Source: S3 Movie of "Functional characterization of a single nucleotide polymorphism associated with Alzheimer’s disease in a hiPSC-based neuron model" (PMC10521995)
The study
The authors use CRISPR/Cas9 to put a non-coding variant, rs148726219, into a human iPSC line (BIONi010-C-13) as one or two copies, turn the cells into excitatory neurons by doxycycline-induced NGN2, and compare edited and unedited clones.

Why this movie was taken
It is one of three calcium recordings, one per genotype (wild-type, heterozygous, homozygous); this one is the homozygous clone HOM-2H6. The neurons were given AAV6-syn-GCaMP6f on day 7 and, per the text, imaged on day 45 of differentiation. GCaMP6f is a calcium sensor under a neuronal (synapsin) promoter, shown in greyscale, brighter when calcium rises. Single field, Opera Phenix high-content imager, 37°C, 5% CO2; no stimulus is described. 2000 continuous frames: the methods say 3 Hz, a figure legend says 1 s per frame, so timing is unsure. No clock or scale bar seen.

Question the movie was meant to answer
How does calcium activity in individual neurons vary over time, and how is it related between neurons across the field?

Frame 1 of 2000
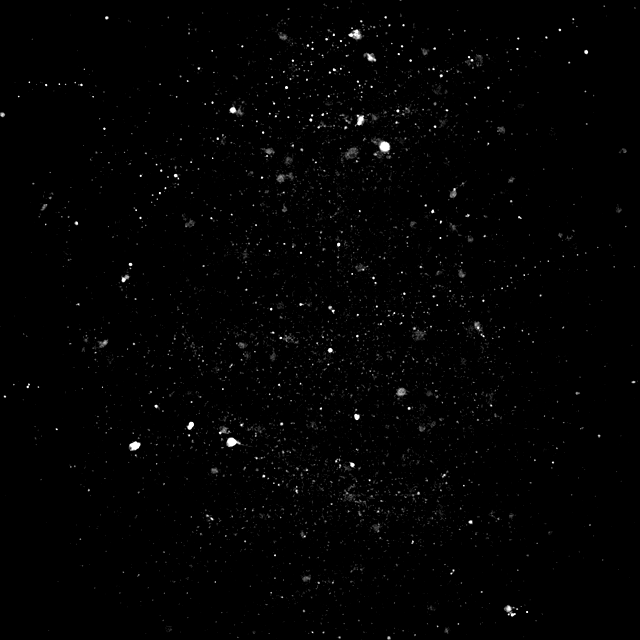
These are human NGN2-induced excitatory neurons, homozygous for rs148726219, in a dense culture where somata are linked by axons and dendrites too thin or dim to follow here. When such a neuron fires, voltage-gated calcium channels open and calcium floods the soma; pumps and exchangers then clear it over a second or so. GCaMP6f follows that rise and fall, so it reports bursts better than single spikes. In other NGN2 cultures, glutamatergic synapses recruit many neurons into shared bursts by about this age. With no stimulus, the recording asks whether these cells fire alone or together.

At this moment the network appears to be between bursts: most recognisable somata are faint, some with a darker centre that fits sensor excluded from the nucleus, and no neurite mesh is lit. About ten compact bodies are very bright. They may be caught mid-transient, but rounded, saturated cells could equally be calcium-overloaded, dying or overexpressing the sensor; only whether they decay will tell. The many puncta, some strung in rows like beads along a process, are probably varicosities, fragmented neurites or autofluorescent debris. A single frame cannot separate resting calcium from expression level, so this serves as the baseline.

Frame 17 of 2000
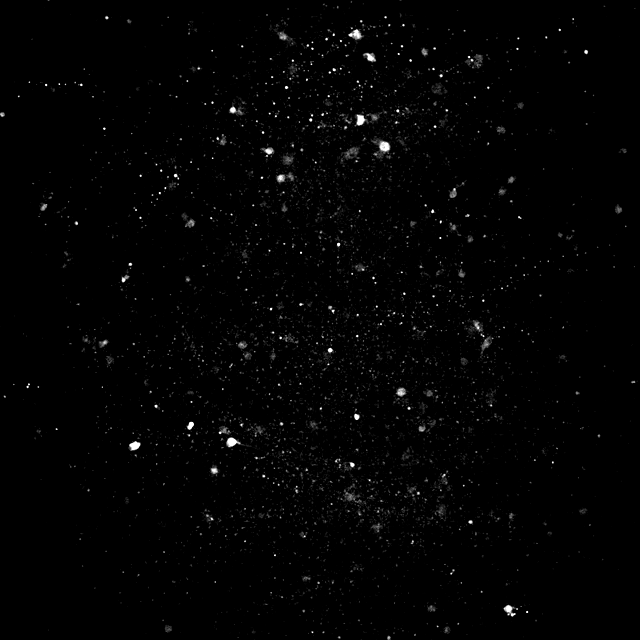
The neurons have just fired a shared burst and are now clearing the calcium. Dozens of somata, from the dense centre to the sparse edges, were dim at frame 9 and bright by frame 12; most have since dropped to an intermediate glow. No spreading front was resolved, so recruitment was faster than this sampling. Shared glutamatergic drive, with each firing cell exciting its neighbours, is the likely cause, but without a synaptic blocker it remains inference. The slower fall reflects calcium extrusion, uptake into stores and GCaMP6f's own off-rate. At the peak, a thin process beside one responding soma briefly lit, suggesting calcium entered neurites too.

Participation was uneven: some somata, including one with a short bright process, barely changed. Most of the very bright compact bodies and puncta also stayed steady, which argues against a slow transient and favours overload, saturated sensor or debris. One bright cluster near the field's edge, however, dimmed before the burst and rebounded with it, so it includes a responsive cell.

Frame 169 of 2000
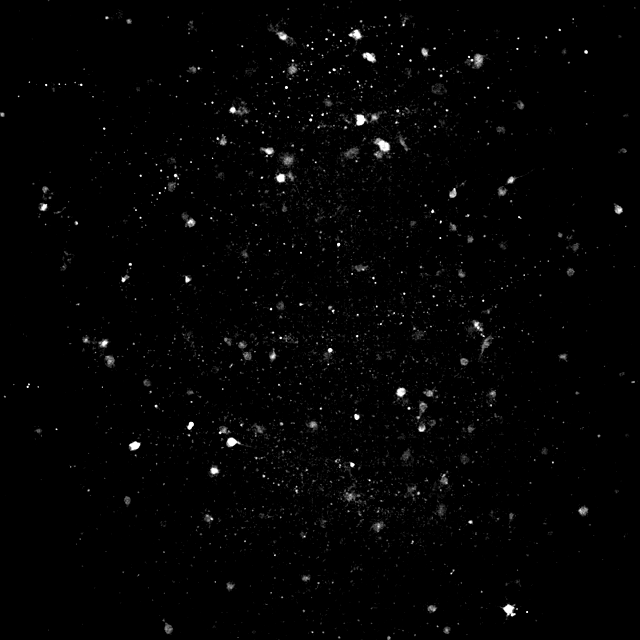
The network has kept bursting at a fairly steady pace, and this is its sixth shared response since the last note. Somata from the dense centre to the edges light at about frames 37, 65, 89, 113, 145 and 169, some 24 to 32 file frames apart, and fall most of the way back within one or two distinct images each time. About eight to nine in ten of the responsive somata join each burst, which fits a stable, recurrently connected population, probably through glutamatergic synapses.

Cells are not in lockstep. The lower-right cluster is still modest at 113 and 145 and saturates one image later, and a small soma in the sparser centre-left is dark at 145 but lit by 149, as most others begin to fall. This looks like staggered recruitment within a burst. Short processes beside several somata are visible, suggesting calcium entry into proximal neurites.

Some bright bodies also rise to near saturation with the bursts, so these are living, responsive neurons; several others and the beaded puncta hold steady. A compact body in the upper left behaves differently again: it fades at 25, switches on just after the burst at 65, holds steady until about 105, and switches on again just after 145.

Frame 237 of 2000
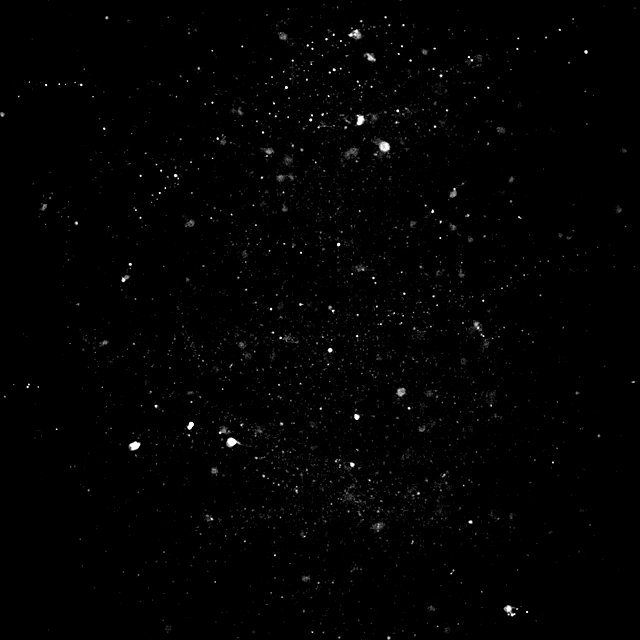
The network has fired three more shared bursts, at about frames 193, 217 and 233, and is now clearing the last. Each lights about nine in ten of the responsive somata from the dense centre to the edges, including the elongated cell at the right of the dense centre, and each is largely over one image later. The intervals, 24, 24 and 16 frames, are similar to those before, so the network recovers its excitability quickly; recurrent, probably glutamatergic, excitation then re-ignites it. The slight glow in several somata at 237 is the falling tail of the burst at 233.

The lower-right cluster clears more slowly than its neighbours: it saturates with the burst at 217, is still bright at 225 when most cells are down, and fades by 229. Prolonged firing or a larger calcium load, rather than a separate private event, explains this best.

Several near-saturated somata in the upper centre and lower left stay bright between bursts, so sustained calcium load or high sensor expression could explain them. The compact upper-left body, bright since 149, holds its level through the burst at 193 and drops as the burst at 217 begins.

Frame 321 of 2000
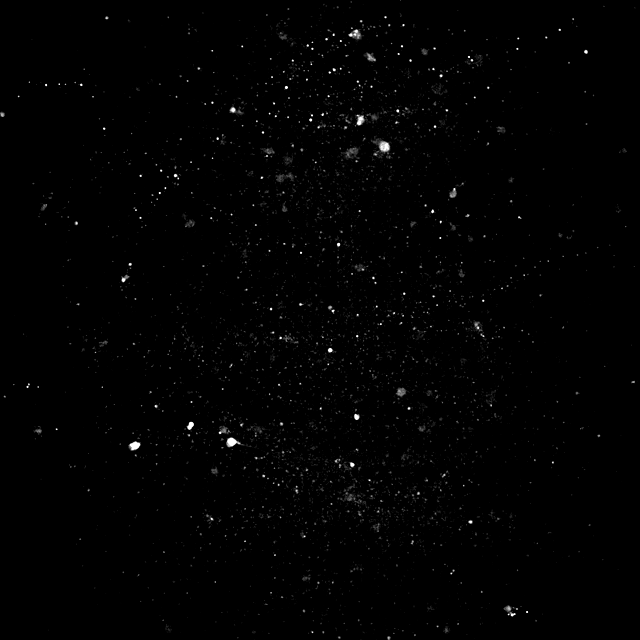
The network has fired three more shared bursts, at about frames 273, 293 and 313, and is near rest again at 321. Before them came a quiet stretch of about 40 frames from the burst at 233, longer than the usual interval, and then the network repeated every 20. Nearly nine in ten of the responsive somata join each burst, so recruitment still looks network-wide and probably synaptic.

Some cells also act alone. The lower-right cluster rises at 261 and stays bright to 269, before the network fires at 273, with only a small minority of other somata stirring, so this is a fairly clear solo event or an early lead. By contrast, the soma glowing right of the dense centre near 279 is clearing the burst at 273, not firing by itself.

The compact upper-left body switched on just after the burst at 273 and has stayed bright through the bursts at 293 and 313 and the gaps between. It has not moved between its two states, and its earlier onsets also followed bursts, so a calcium plateau set off by network input is now more likely than drifting debris. The lower-left near-saturated bodies do not visibly vary.

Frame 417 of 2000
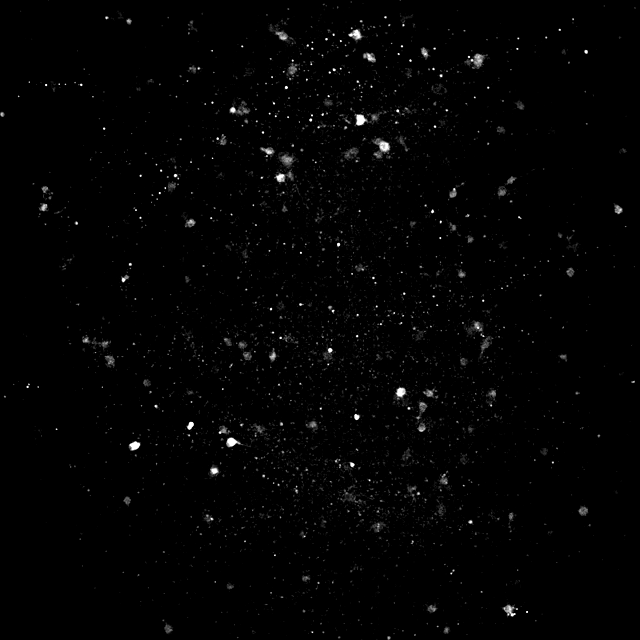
The network has kept bursting, with shared responses at about frames 345, 365, 385 and 417. Somata light from the centre to the edges each time, with some 84 to 92 percent of the responsive cells taking part, and nearly the same cells recur, which favours fixed recurrent connections, probably glutamatergic, that recover within about 20 frames. The partial glow at 369 is the tail of the burst at 365. Individual bursts differ in size: 365 is stronger in most cells than 385.

Some cells keep their own timing. At 353, between bursts, the soma touching the near-saturated upper-centre cell lights, and another below the bright lower-left group glows, while about one cell in twenty is active elsewhere.

The bright upper-centre body just above that near-saturated cell rises with every burst, marking it as responsive. The lower-left saturated bodies still do not visibly vary, though saturation could hide transients. The compact upper-left body drops just after 345, stays dark through 365, and switches on again one image after the burst at 385. Network input thus often precedes its rise, but not every burst switches it on.

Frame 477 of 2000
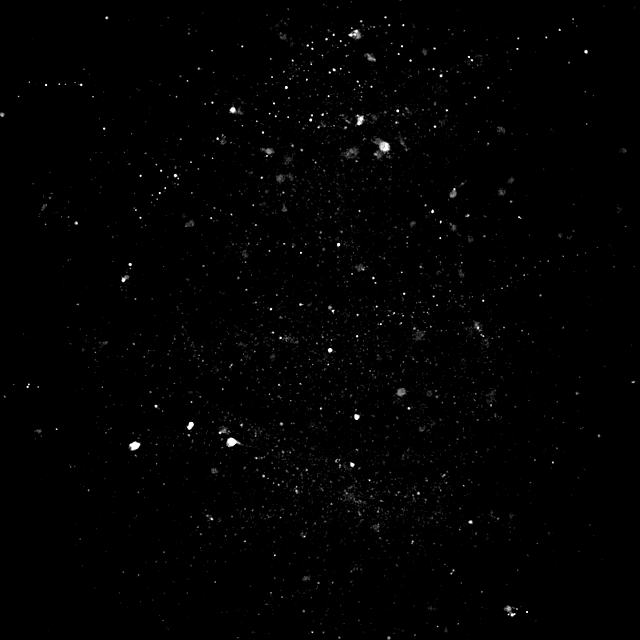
The network has fired three more times rather than resting. After the burst at frame 417 cleared within one or two images, a smaller response followed at 429, a strong one at 441 and another strong one at 469; at 477 most somata are back down. The 12-frame gaps from 417 to 429 to 441 are the shortest so far, and the burst at 441 is no weaker for them, so whatever restrains the network between bursts, perhaps synaptic depression or afterhyperpolarisation, has largely worn off within 12 frames. The real pause here, 449 to 465, is brief.

Several cells that are near-saturated in the bursts, one right of centre and one left of the upper-centre group, fall sharply between them, so intense calcium signals here are often reversible.

Individual cells still fire between bursts. The soma touching the near-saturated upper-centre cell lit at 437, as it did at 353, with almost no network activity. The compact upper-left body went dark as the network fired at 429, stayed dark through the burst at 441, and switched on again just after 469, repeating its pattern of rising in the wake of a burst. The lower-left saturated bodies remain unchanged.

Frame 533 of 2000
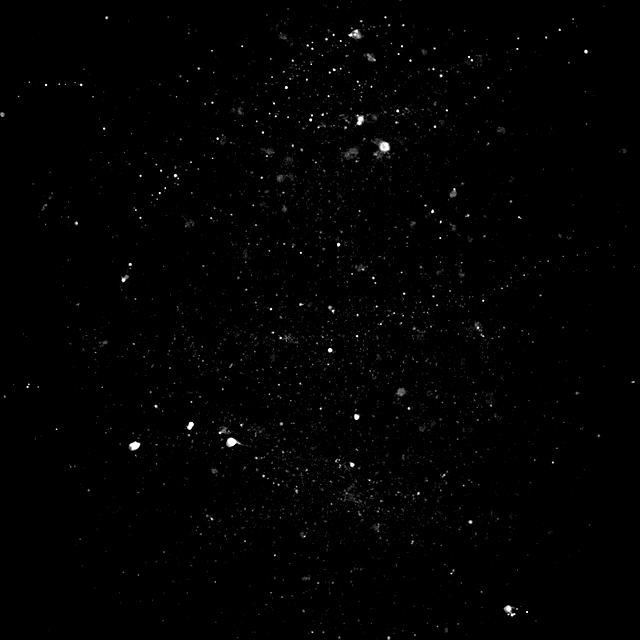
The network has rested for about 40 frames between bursts and then fired twice, at about frames 509 and 525, and is near baseline at 533. Both responses light nearly nine in ten of the responsive somata from the dense centre to both edges, and each clears within one or two images. Rapid recruitment of the same cells fits recurrent, probably glutamatergic, excitation, and the second burst is almost as strong as the first despite the short 16-frame gap.

A soma left of the upper-centre group flares alone at 496 during the rest, is dim by 505, then joins the bursts. The same neuron can thus fire both privately and with the network. The lower-right cluster begins to rise at 501 and is bright at 505, one image before the network fires at 509, so it either leads that burst or fires just ahead of it by chance.

The compact upper-left body, bright since just after 469, drops by 513 and stays dark through the burst at 525. It reports two steady states rather than transients, and a burst does not always switch it on, so its own recovery may matter as well as the input.

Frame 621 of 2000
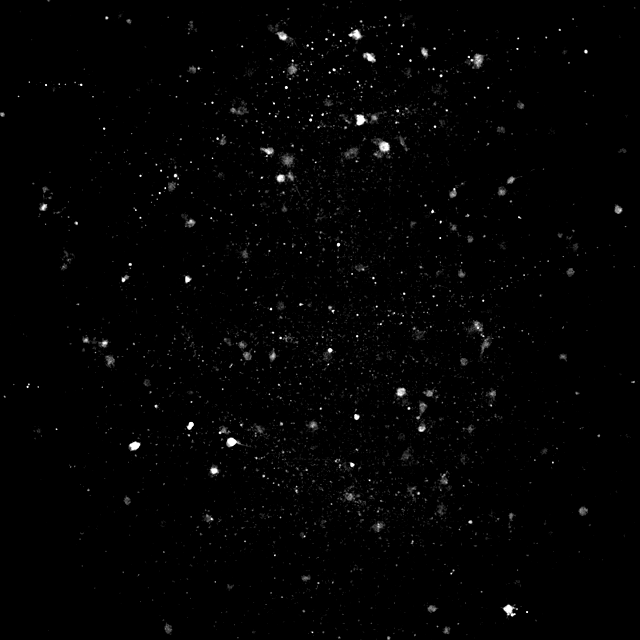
The network has fired a partial burst at about frame 545, a broader one at 569, then rested for 52 frames before a strong shared burst at 621. About 70 percent of the responsive somata join at 545, 77 percent at 569 and 91 percent at 621, again with familiar members. The rest is the longest pause so far, well beyond the usual interval of about 24 frames, so the spacing is irregular. Synaptic depression or afterhyperpolarisation could hold the network down, but bursts 12 frames apart earlier show that such a long recovery is not always needed.

Private firing continues in the pause. The soma touching the near-saturated upper-centre cell is lit at 561 and 577, one left of its group at 593, the elongated cell from 605 to 613, and the lower-right cluster from 609 to 617. None recruits the field at once, so probably several cells must fire together to ignite a burst. A soma below the bright lower-left group glows weakly near 606 before joining strongly.

The compact upper-left body switches on just after 545, stays bright through the burst at 569, drops by 577, and begins to rise again during the burst at 621.

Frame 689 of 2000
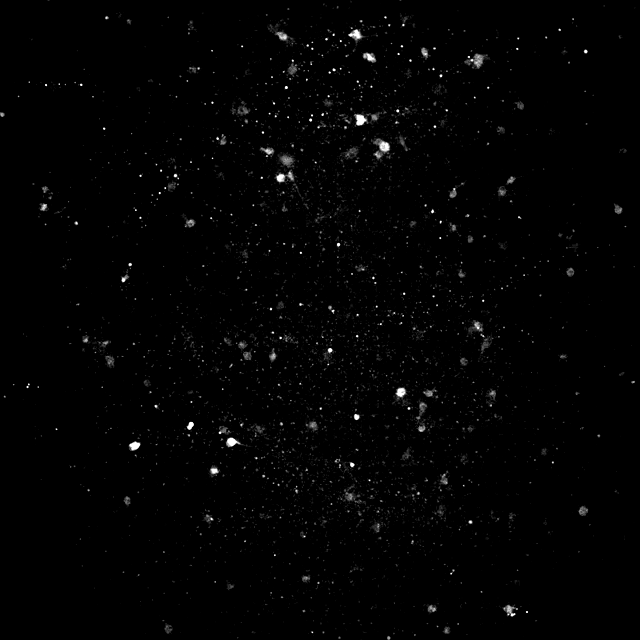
The network has entered a dense run of bursts, firing at about frames 633, 653, 665, 677 and 689, some only 12 frames apart. Between them most somata fall back almost to rest, so these are separate events rather than one prolonged glow. Participation is roughly 72 to 86 percent of the responsive cells, a little below the burst at 621. Coming straight after the longest pause so far, the run suggests that excitability had recovered well, so recurrent, probably glutamatergic, excitation could re-ignite quickly.

Membership varies between bursts. The small soma in the sparser centre-left is strong at 621 and 665, weaker at 677 and almost dark at 689, while the upper-right soma and many others respond strongly. This cell fails on one burst rather than peaking at a different time, since it is also nearly dark in the image after. A thin process below the pair left of the upper-centre group glows with its cells, suggesting calcium entry into a neurite.

The lower-right cluster saturates with the burst at 653 and is still bright one image later, when most cells are down, which is slow clearance rather than private firing. The compact upper-left body, on since 625, drops by 669.

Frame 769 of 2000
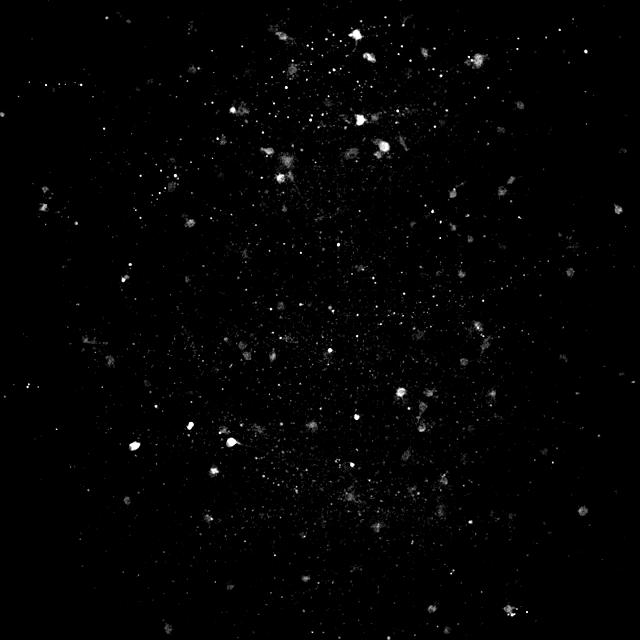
The network has cleared its run of bursts, paused for about 44 frames and fired again, strongly at 733, partially at 753 and strongly now at 769. About nine in ten of the responsive somata join at 733, 64 percent at 753 and 86 percent at 769, from the dense centre to both edges with largely familiar members. A dense run followed by a long pause fits slow recovery from synaptic depression or afterhyperpolarisation, although the spacing elsewhere is too irregular to make this a rule.

Private activity continues. The soma touching the near-saturated upper-centre cell is lit at 701 while the network is silent. The lower-right cluster rises at 725 and saturates at 729, one image before the network fires at 733, so this flare is an early lead or a coincidence rather than clearly private. The thin process below the pair left of the upper-centre group glows again with its cells, supporting calcium entry into a neurite.

The compact upper-left body switches on after the burst at 689, drops by 717, and switches on again with the burst at 753, holding steady through 769. Its onsets keep falling at or just after bursts.

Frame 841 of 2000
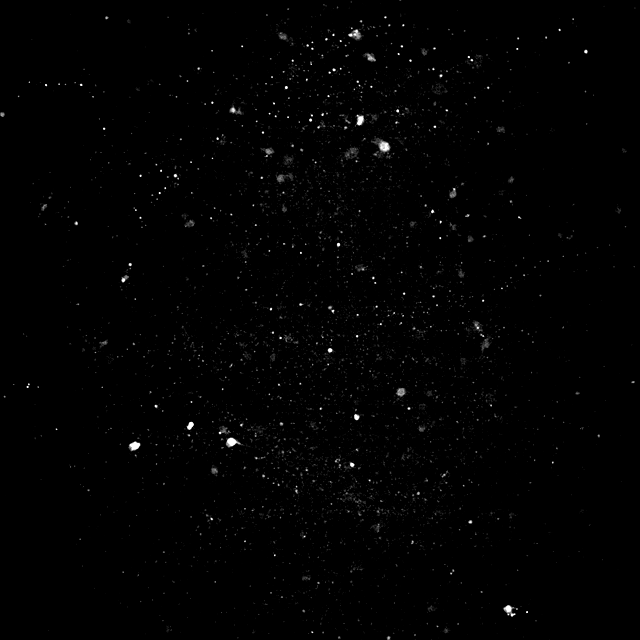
The network has fired three more shared bursts, at about frames 793, 805 and 837, and is now clearing the last. At 801 almost every soma is back at rest, so 793 and 805 are two separate bursts 12 frames apart, each recruiting nearly nine in ten of the responsive cells, and not one prolonged response. A pause of about 32 frames follows before the strong burst at 837. Recurrent, probably glutamatergic, excitation can evidently re-ignite soon after a burst, while at other times the network waits longer.

Response strength varies within a familiar membership: both cells of the pair left of the upper-centre group respond more strongly at 793 than at 769.

The weak glow in several somata at 841 is the tail of the burst at 837, and the lower-right cluster, still bright then, is clearing the same burst more slowly than its neighbours, so it is not firing alone.

The compact upper-left body, on since 753, drops by 801 and misses the burst at 805, then switches on again by 841, directly after the burst at 837. This is the same sequence seen after 65, 145, 273, 385, 469 and 545.

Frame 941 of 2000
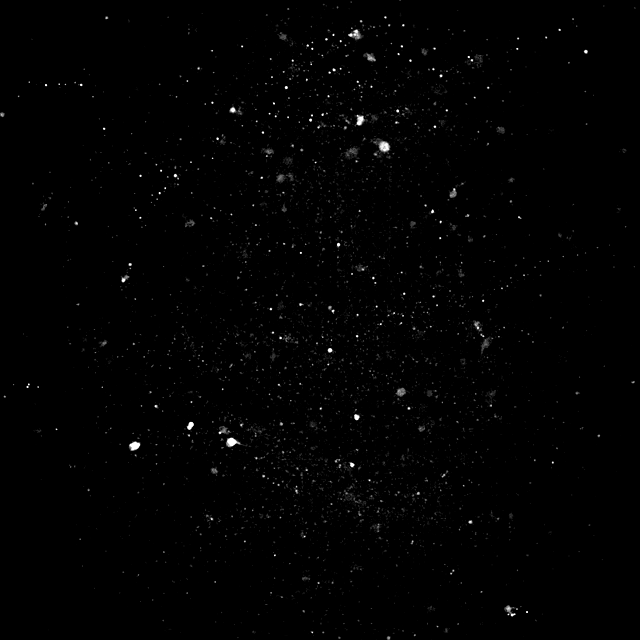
The network has fired five times over this stretch, about half of the responsive somata at frame 861 and some 80 to 85 percent at 873, 889, 913 and 937, and is at rest again at 941. At 857 a subset is already raised, including a soma at the far right and a diffuse one left of the upper-centre group, while others peak at 861, so that small burst recruits its members in steps. At 881 and 885 almost every soma is down, which makes 873 and 889 separate bursts.

Some cells lag. The elongated cell right of the centre and the lower-right cluster are weak at 873 but strong one image later, and both respond promptly at 889. This favours variable, staggered recruitment through recurrent synapses. The faint glow of the elongated cell at 941 is the tail of the burst at 937.

The soma touching the near-saturated upper-centre cell rises with the burst at 889 but peaks at 893, after the network has fallen, in the strongest response it has shown, so its timing remains partly its own. The compact upper-left body drops at 865, stays dark through the bursts at 873 and 889, and switches on just after 913.

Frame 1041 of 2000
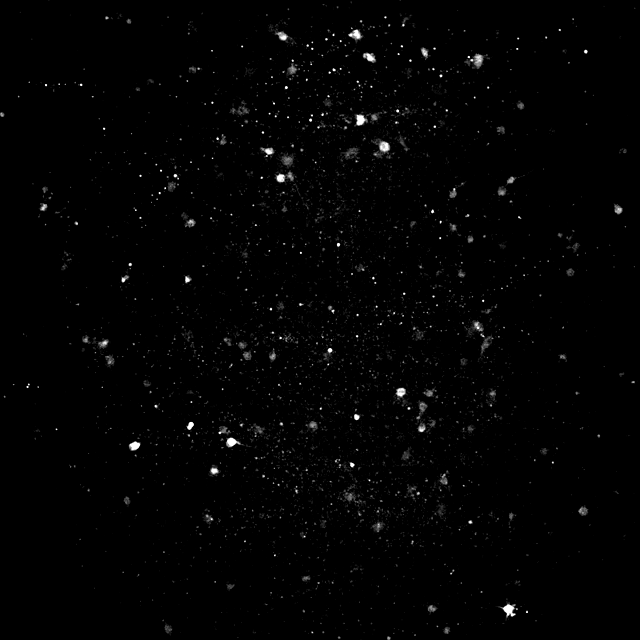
The network has continued with shared bursts at about frames 949, 977, 993, 1021 to 1025, and now 1041. Participation varies: about 78 percent of the responsive somata at 949, 59 percent at 977, 77 percent at 993 and 89 percent at 1041. Almost every soma is at rest at 1029 to 1037, so the strong burst at 1041 is a new event and not the growth of the previous one. Bursts of different size at similar spacing suggest that the number of cells recruited through recurrent excitation varies from one ignition to the next.

The response at 1021 to 1025 is staggered, with some cells, including the lower soma of the pair left of the upper-centre group, brightest in the first image and others, including the lower-right cluster and the elongated cell, in the second. That lower soma also brightens at 973, one image before the burst at 977, so it can be an early recruit. The small centre-left soma is strong at 1041 and weaker in the earlier bursts.

The compact upper-left body drops by 957, switches on during the burst at 993, and falls just before 1041. A diffuse soma beside it rises and falls with the network instead, so the two are separate structures.

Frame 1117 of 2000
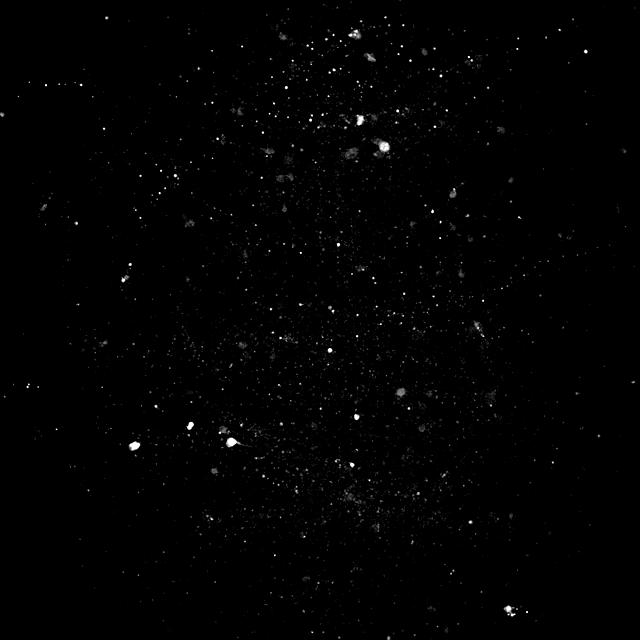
The network has cleared the burst at frame 1041, stirred weakly near 1057 to 1061, and fired shared bursts at about 1081, 1093 and 1113. Just over a third of the responsive somata take part in the weak event, then about 72, 84 and 86 percent in the three bursts. The network is at rest between them, so even 1081 and 1093, 12 frames apart, are separate ignitions, and the second is larger than the first. Synaptic depression or afterhyperpolarisation has evidently not suppressed it.

Membership differs between these two bursts. The small centre-left soma and the elongated cell right of centre are strong at 1081 but nearly dark at 1093, while the lower soma of the pair left of the upper-centre group strengthens. Because most cells are at rest in between, this is a change of participants and not one event seen at two phases. Those two cells may still be refractory, or their inputs may have failed.

The lower-right cluster saturates with the burst at 1113, and its glow at 1117 is the tail of that. The compact upper-left body switches on with the burst at 1081 to 1085, holds through 1093, and drops just before 1113.

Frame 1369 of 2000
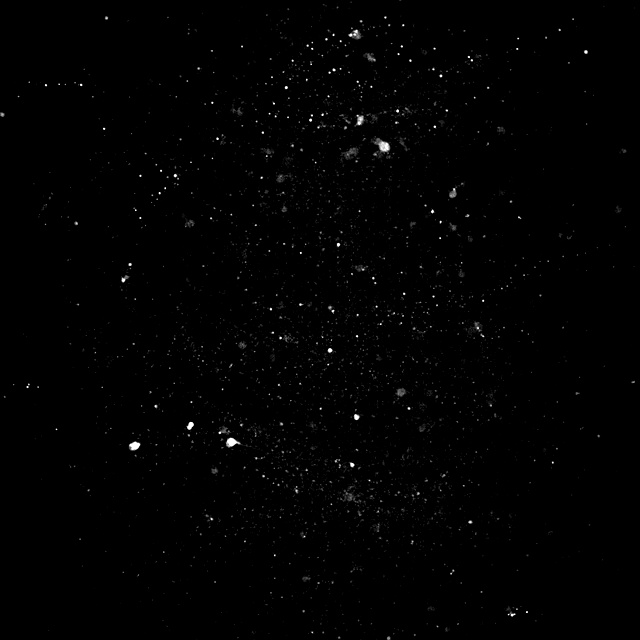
The network has burst at least ten times over this long stretch and is near rest again now. Strong shared responses, joined by about 80 to 89 percent of the responsive somata, come at about frames 1177, 1221, 1277, 1317 and 1345, with smaller ones at 1153, 1237, 1257, 1301 and 1329; weaker stirrings at 1129 and 1201 involve about a third of the cells. The spacing, mostly 12 to 28 frames, is much as before, so the pace of firing has not slowed. More bursts now fall short of full recruitment, as if recurrent excitation ignites as often but reaches fewer cells.

Different cells dominate different responses, which variable recruitment through recurrent synapses would explain. The lower-right cluster is slow at 1329, saturating only one image later, and lights with the other bursts, so it follows the network loosely. The bright upper-centre body falls and rises repeatedly with the bursts, so its calcium load is reversible.

The compact upper-left body shows three long plateaus that begin after the burst at 1153, during the burst at 1221 and with the burst at 1301. Its onsets continue to follow network firing, whereas its switch-offs keep no fixed relation to it.

